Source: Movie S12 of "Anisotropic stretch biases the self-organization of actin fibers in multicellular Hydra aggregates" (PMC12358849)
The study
The authors dissociate body columns of adult Hydra vulgaris into single cells and small clusters, let the cells reaggregate into balls that can regenerate into whole animals, and film or fix them to follow how actin fibres become arranged. They also change the physical constraints on the aggregates, for instance by enclosing them in agarose gel.

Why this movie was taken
It is a check on the behaviour of aggregates enclosed in agarose, with cells made visible so that they can be followed. One aggregate is shown in a single greyscale panel. The signal is a lipid dye that labels cells; it is not an actin marker. The Hydra line, the microscope, and whether this agarose has a hole in it are not stated for this movie. The printed clock gives hours and minutes after aggregation, from 30:00 to 36:36, over 100 frames (about 4 min apart if evenly spaced). Scale bar 100 µm.

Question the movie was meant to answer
How do the aggregate as a whole and its labelled cells move or change over time while enclosed in agarose?

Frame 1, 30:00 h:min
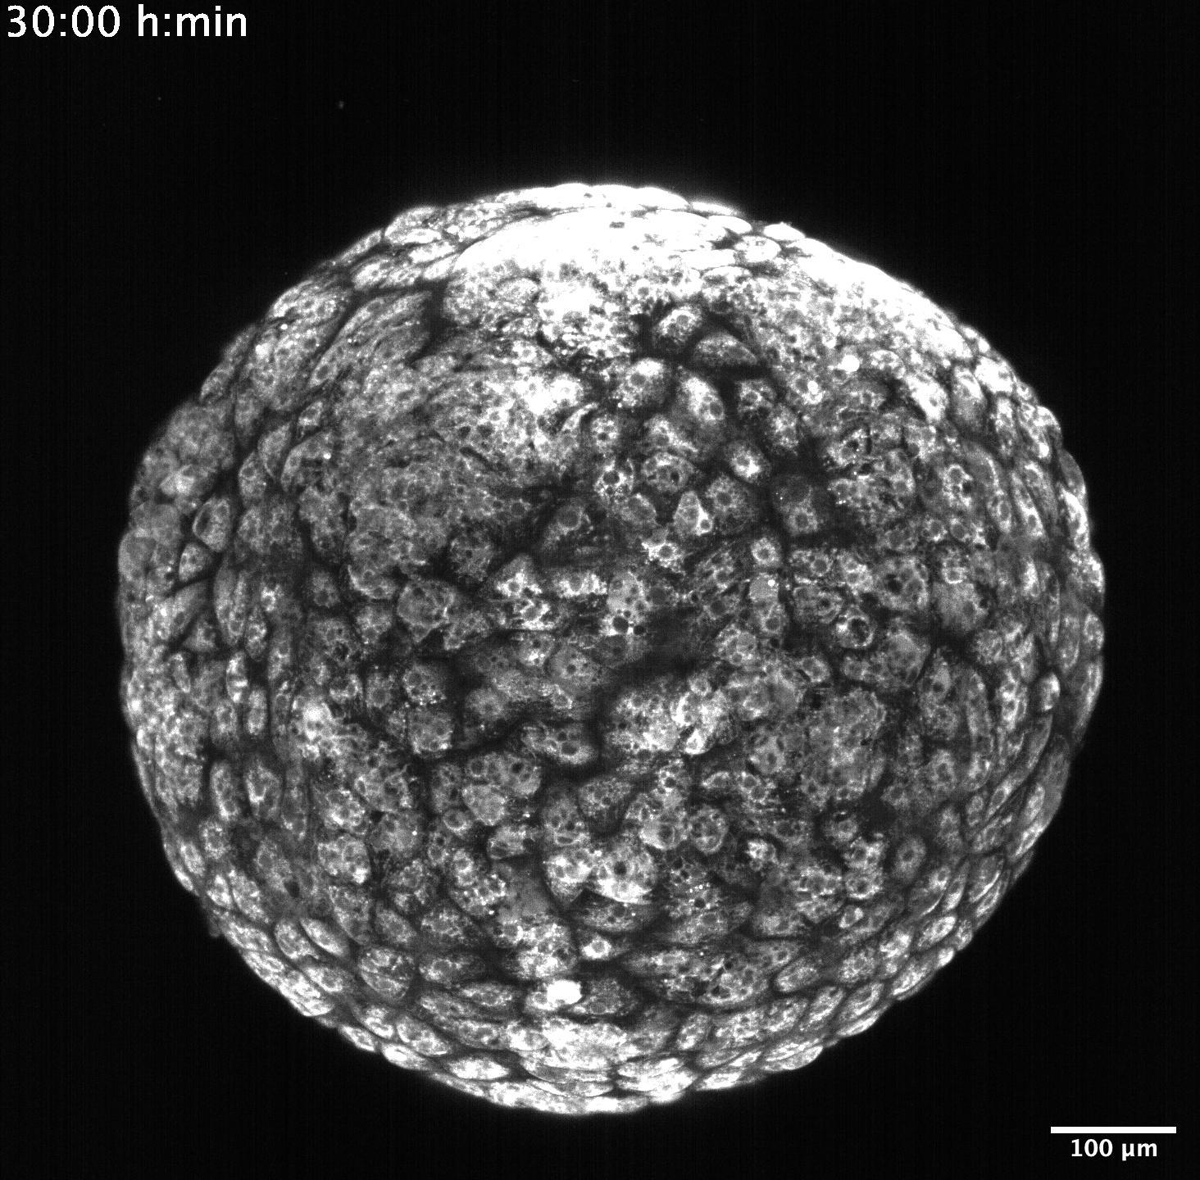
The system is a Hydra aggregate, a ball of dissociated body-column cells rebuilding an epithelium from disorder. Its main builders are ectodermal and endodermal epithelial cells, with interstitial-lineage cells lodged among them. In other aggregates these epithelia sort within about a day into an ectodermal shell around endoderm, then enclose a fluid-filled cavity. Each epithelial cell is also a muscle cell, carrying contractile actin fibres at its base, so the sheet can contract as well as crawl and rearrange. Free aggregates can rotate, deform, swell and deflate. Agarose should restrict these motions, and the experiment asks what the whole ball and its individual cells can still do.

At 30 h the aggregate is a compact, nearly round body about 0.8 mm across, with a continuous, gently scalloped rim of closely fitted cells, consistent with a closed outer epithelium. The lipid dye outlines membrane-rich cytoplasm around dark rounded spaces, probably vacuoles and nuclei, so single cells can be followed. Dark seams between cells may be poorly labelled neighbours or furrows rather than true gaps. One sector is much brighter, perhaps from uneven dye uptake, so it does not establish a distinct tissue. No head, tentacles or body axis is visible; sorting, the cavity and actin order cannot be judged here.

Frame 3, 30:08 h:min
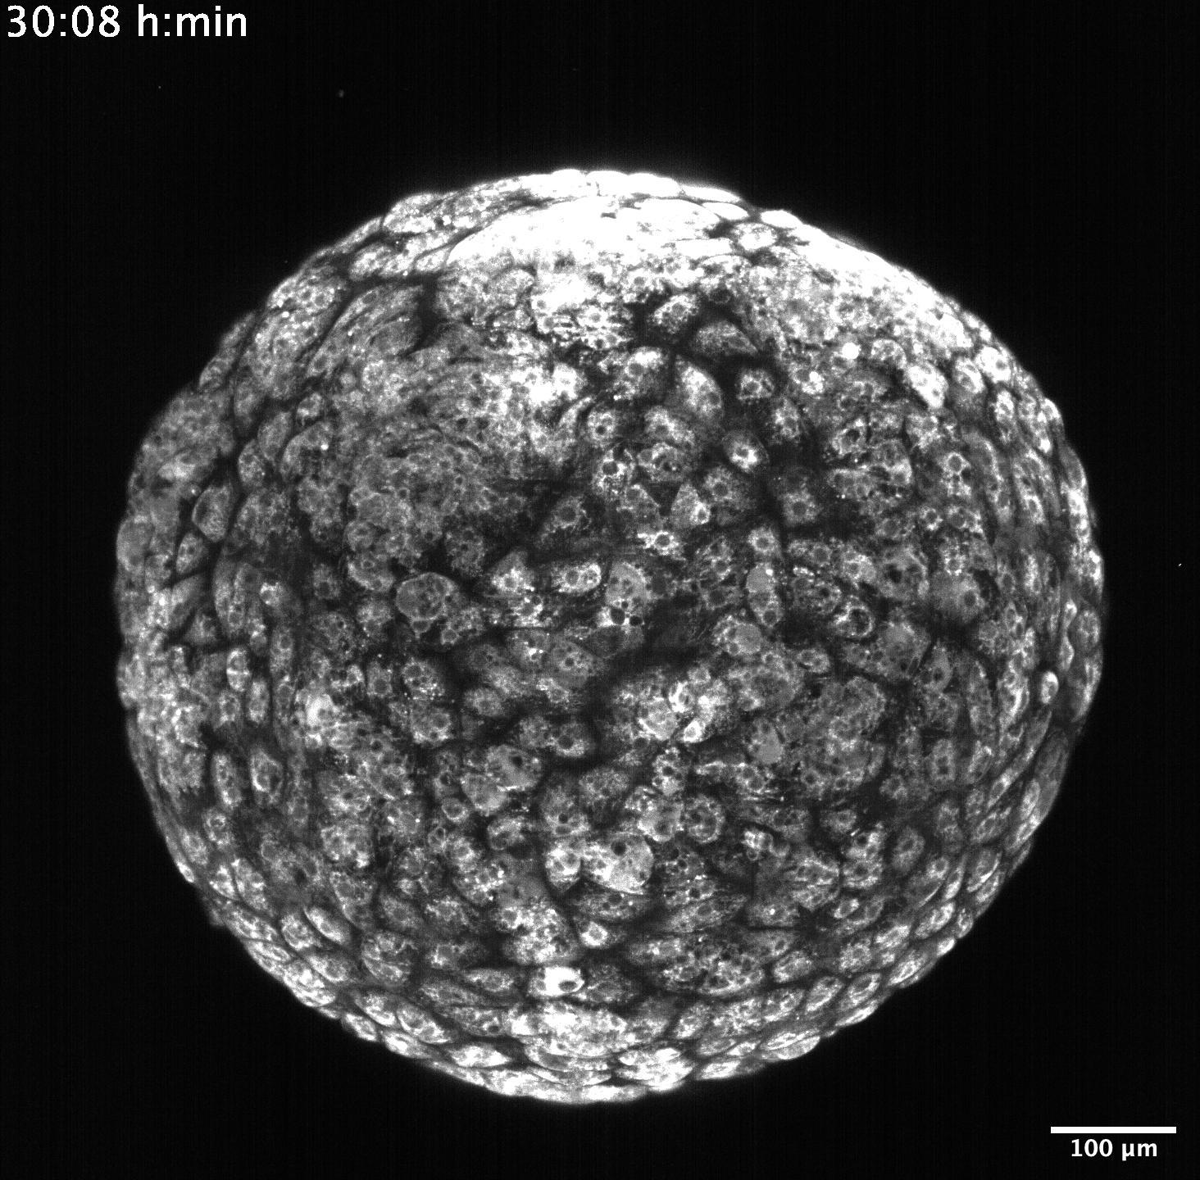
The aggregate is holding together as one cohesive tissue that stays still in its gel: over 8 minutes the whole ball shifts by roughly 10 µm, in two similar steps, and faint specks outside it, probably in the agarose, shift by nearly the same amount in the same direction. The sample therefore most likely drifted as a unit, so the shift itself is no sign of contraction or settling. The diameter stays near 0.8 mm and the rim stays closed. Recognisable cells, such as the isolated ones among the dark seams beside the bright sector, keep the same neighbours, as expected if adhesion between cells holds the sheet together.

Cells facing the viewer move a micrometre or two less than the rim, close to the limit of what can be followed, so a slight roll or gentle strain is possible but not established. Vacuole-like spaces within some cells look different, probably because cells shifted slightly in depth relative to the optical plane. The seams persist, so they are stable features of the tissue on this timescale.

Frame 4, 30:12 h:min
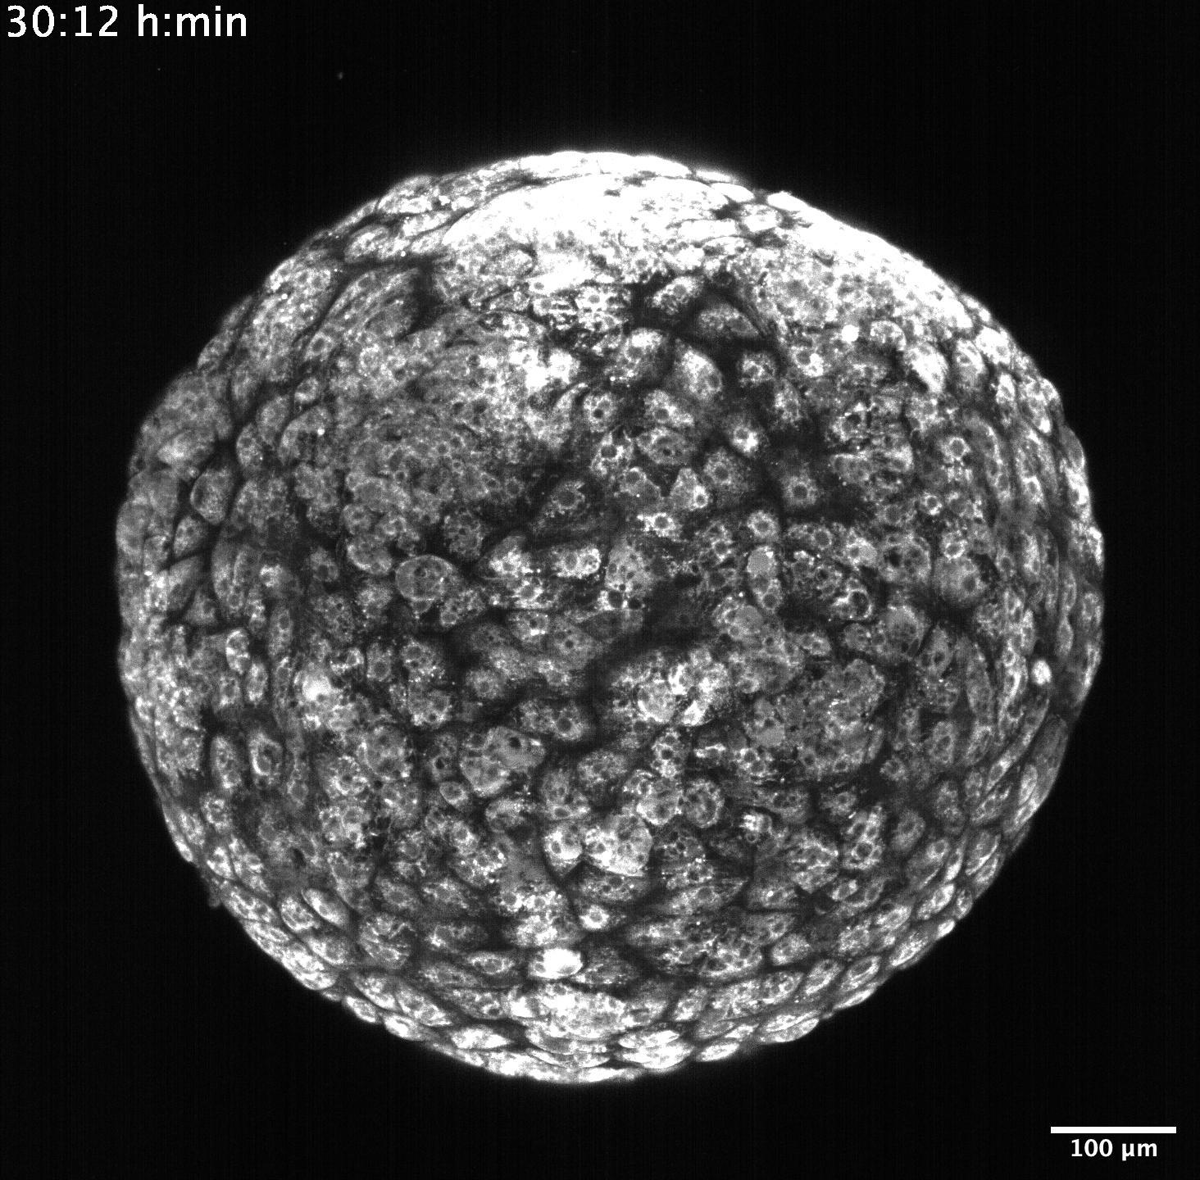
The aggregate is essentially holding still inside its gel. The whole ball shifts by about 15 µm, but faint specks outside it, probably in the agarose, move by nearly the same amount in the same direction, so this larger step is again drift of the whole sample.

Once the common shift is removed, the tissue keeps its outline and size, about 0.8 mm, and most labelled cells stay within a few micrometres of their former positions. The isolated cells beside the bright sector keep their neighbours and the dark seams between them persist, so cell adhesion and the confining gel are probably maintaining the arrangement. A few cells facing the viewer are displaced slightly more than the rest, which could be slight local strain or a small roll. Any contraction that relaxed within these 4 minutes would be missed.

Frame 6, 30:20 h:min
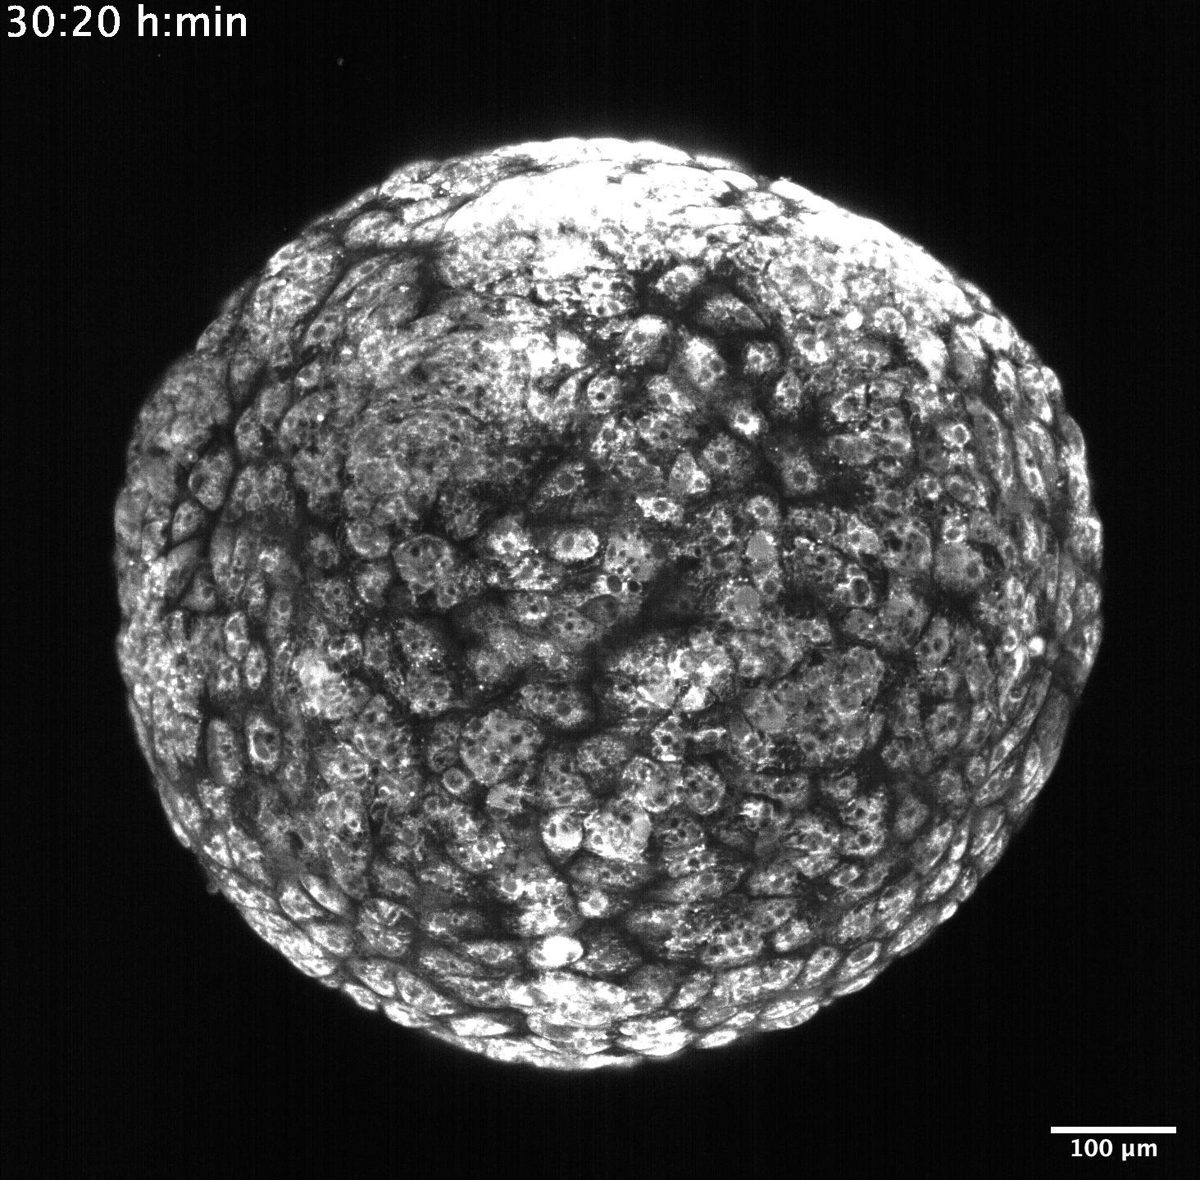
The aggregate stays a cohesive, nearly motionless ball: over these 8 minutes it shifts about 11 µm, the second step smaller than the first, and a speck outside it, probably in the gel, moves by the same amount. The drift of the whole sample is thus slowing, as a mount settling after set-up would. With it removed, the outline and diameter are unchanged, so the tissue shows no net swelling, contraction or rotation.

Within the sheet, most cells stay within a few micrometres of their places, and those along the dark seams keep their neighbours, as expected if adhesion holds the epithelium together. One small bright cell near the flank farthest from these drifts about 8 µm more than the tissue around it while becoming smaller and dimmer. It may be a motile interstitial-lineage cell or one sinking out of focus; the lipid dye cannot tell. Dark spaces inside several cells again change. Small changes in depth would do this, but so would real vacuole turnover: the outer epithelium of Hydra is known to engulf fluid continually into vacuoles (PMC10916863).

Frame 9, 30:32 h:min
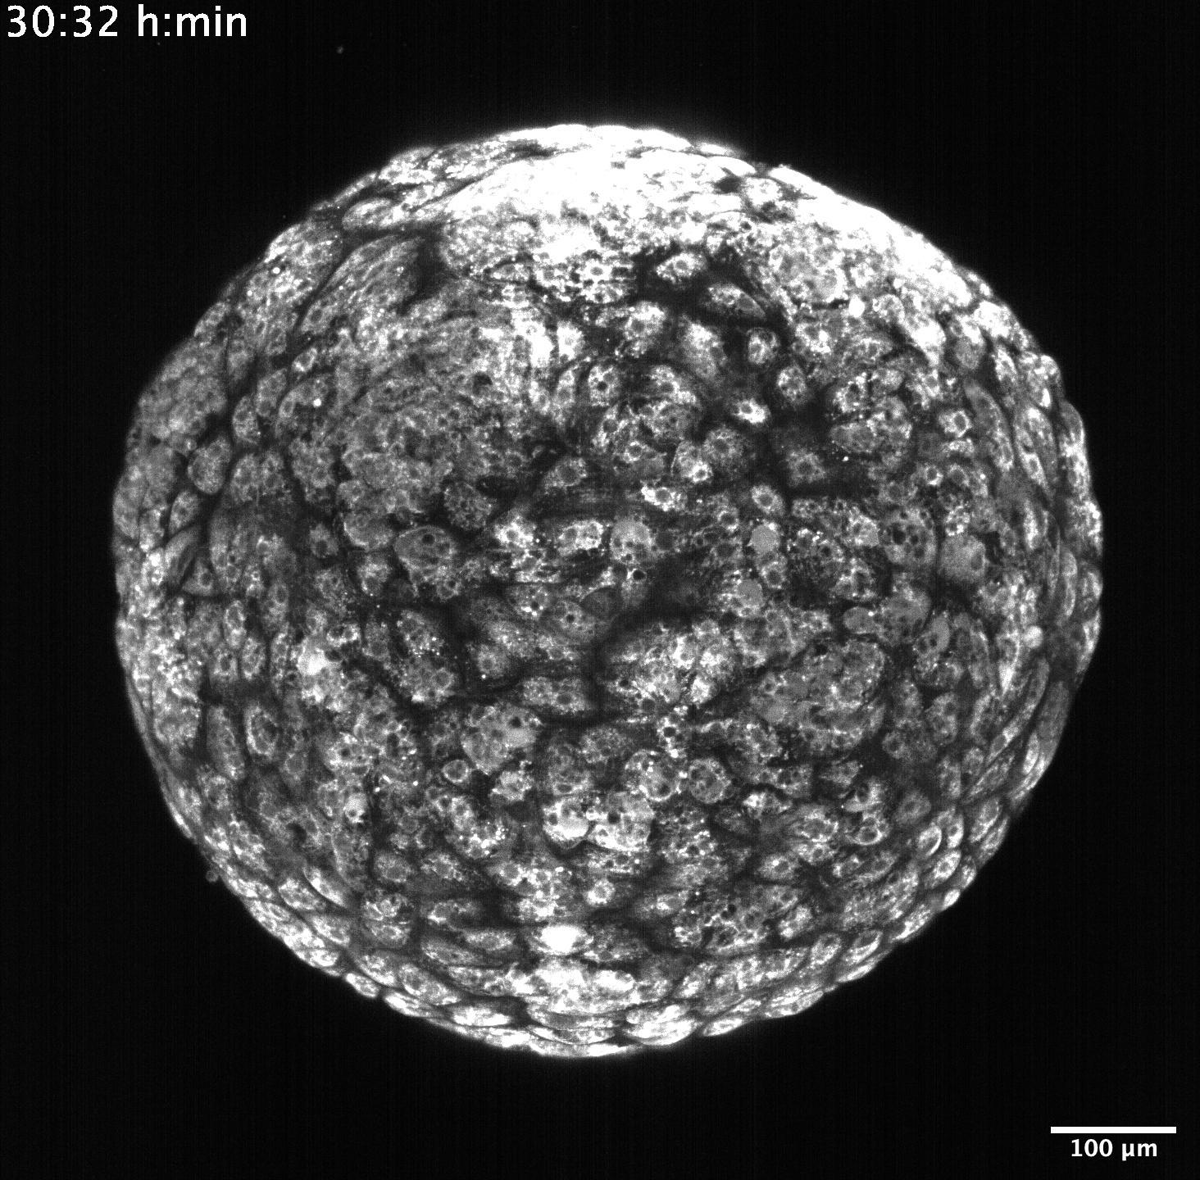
The aggregate is still holding its shape and arrangement. Over these 12 minutes it moves about 10 µm at a steady pace, and the speck beyond its edge moves by the same amount, so this is again sample drift. Its diameter and closed rim are unchanged, and the isolated cells among the dark seams keep the same neighbours, so the tissue shows no sustained contraction, swelling or cell rearrangement.

After the drift is removed, some cells facing the viewer are displaced by several micrometres relative to the rim while staying beside their neighbours. Intact junctions would let the epithelium shear or roll slightly without exchanging neighbours; a small change in optical depth could contribute. Some cells dim or show different vacuole-like spaces, which such a depth change could explain.

Faint parallel streaks cross a few central cells. They may be basal muscle processes or scan distortion from brief twitches; the lipid dye cannot show whether actin fibres are present.

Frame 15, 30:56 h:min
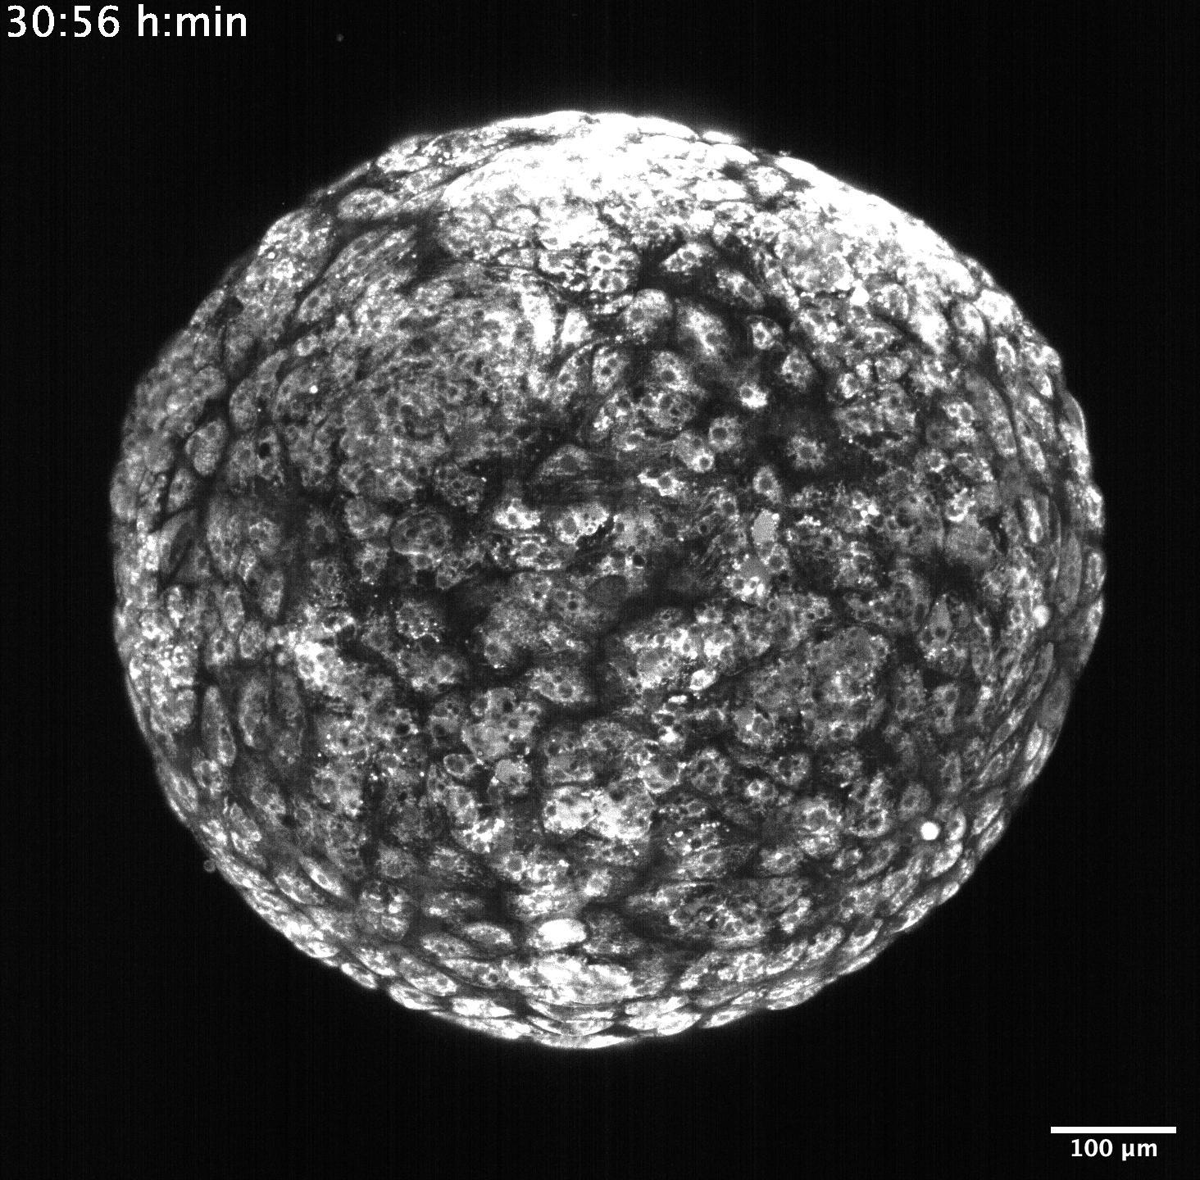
The aggregate keeps its form but has probably begun to widen very slightly. The ball and a speck outside it shift together by about 10 µm, so sample drift continues. Around that shared motion the diameter grows by about 0.5% in 24 minutes and labelled cells across the face spread apart by a similar fraction, as a sheet stretched over a slowly filling cavity would, though a focus change could mimic so small a rise. There is no rotation, and the isolated cells beside the bright sector stay with the same neighbours, consistent with an epithelium held by stable junctions.

The clearest local change is a compact, bright, round body about 13 µm across, which appears on the flank opposite the bright sector by 30:48 and is sharper by 30:52. It may be a dying or extruding cell rounding up, a cell rounding to divide, or an interstitial-lineage cell moving into view; the lipid dye cannot distinguish these. Another small bright cell on the same flank shifts roughly 10 µm beyond the drift and looks rounder, so limited local movement is possible despite confinement.

Parallel streaks lie beside the same triangular cell near the centre in frame after frame and keep their direction. This favours a lasting structure, such as basal muscle processes, over scan distortion, though the lipid dye does not report actin.

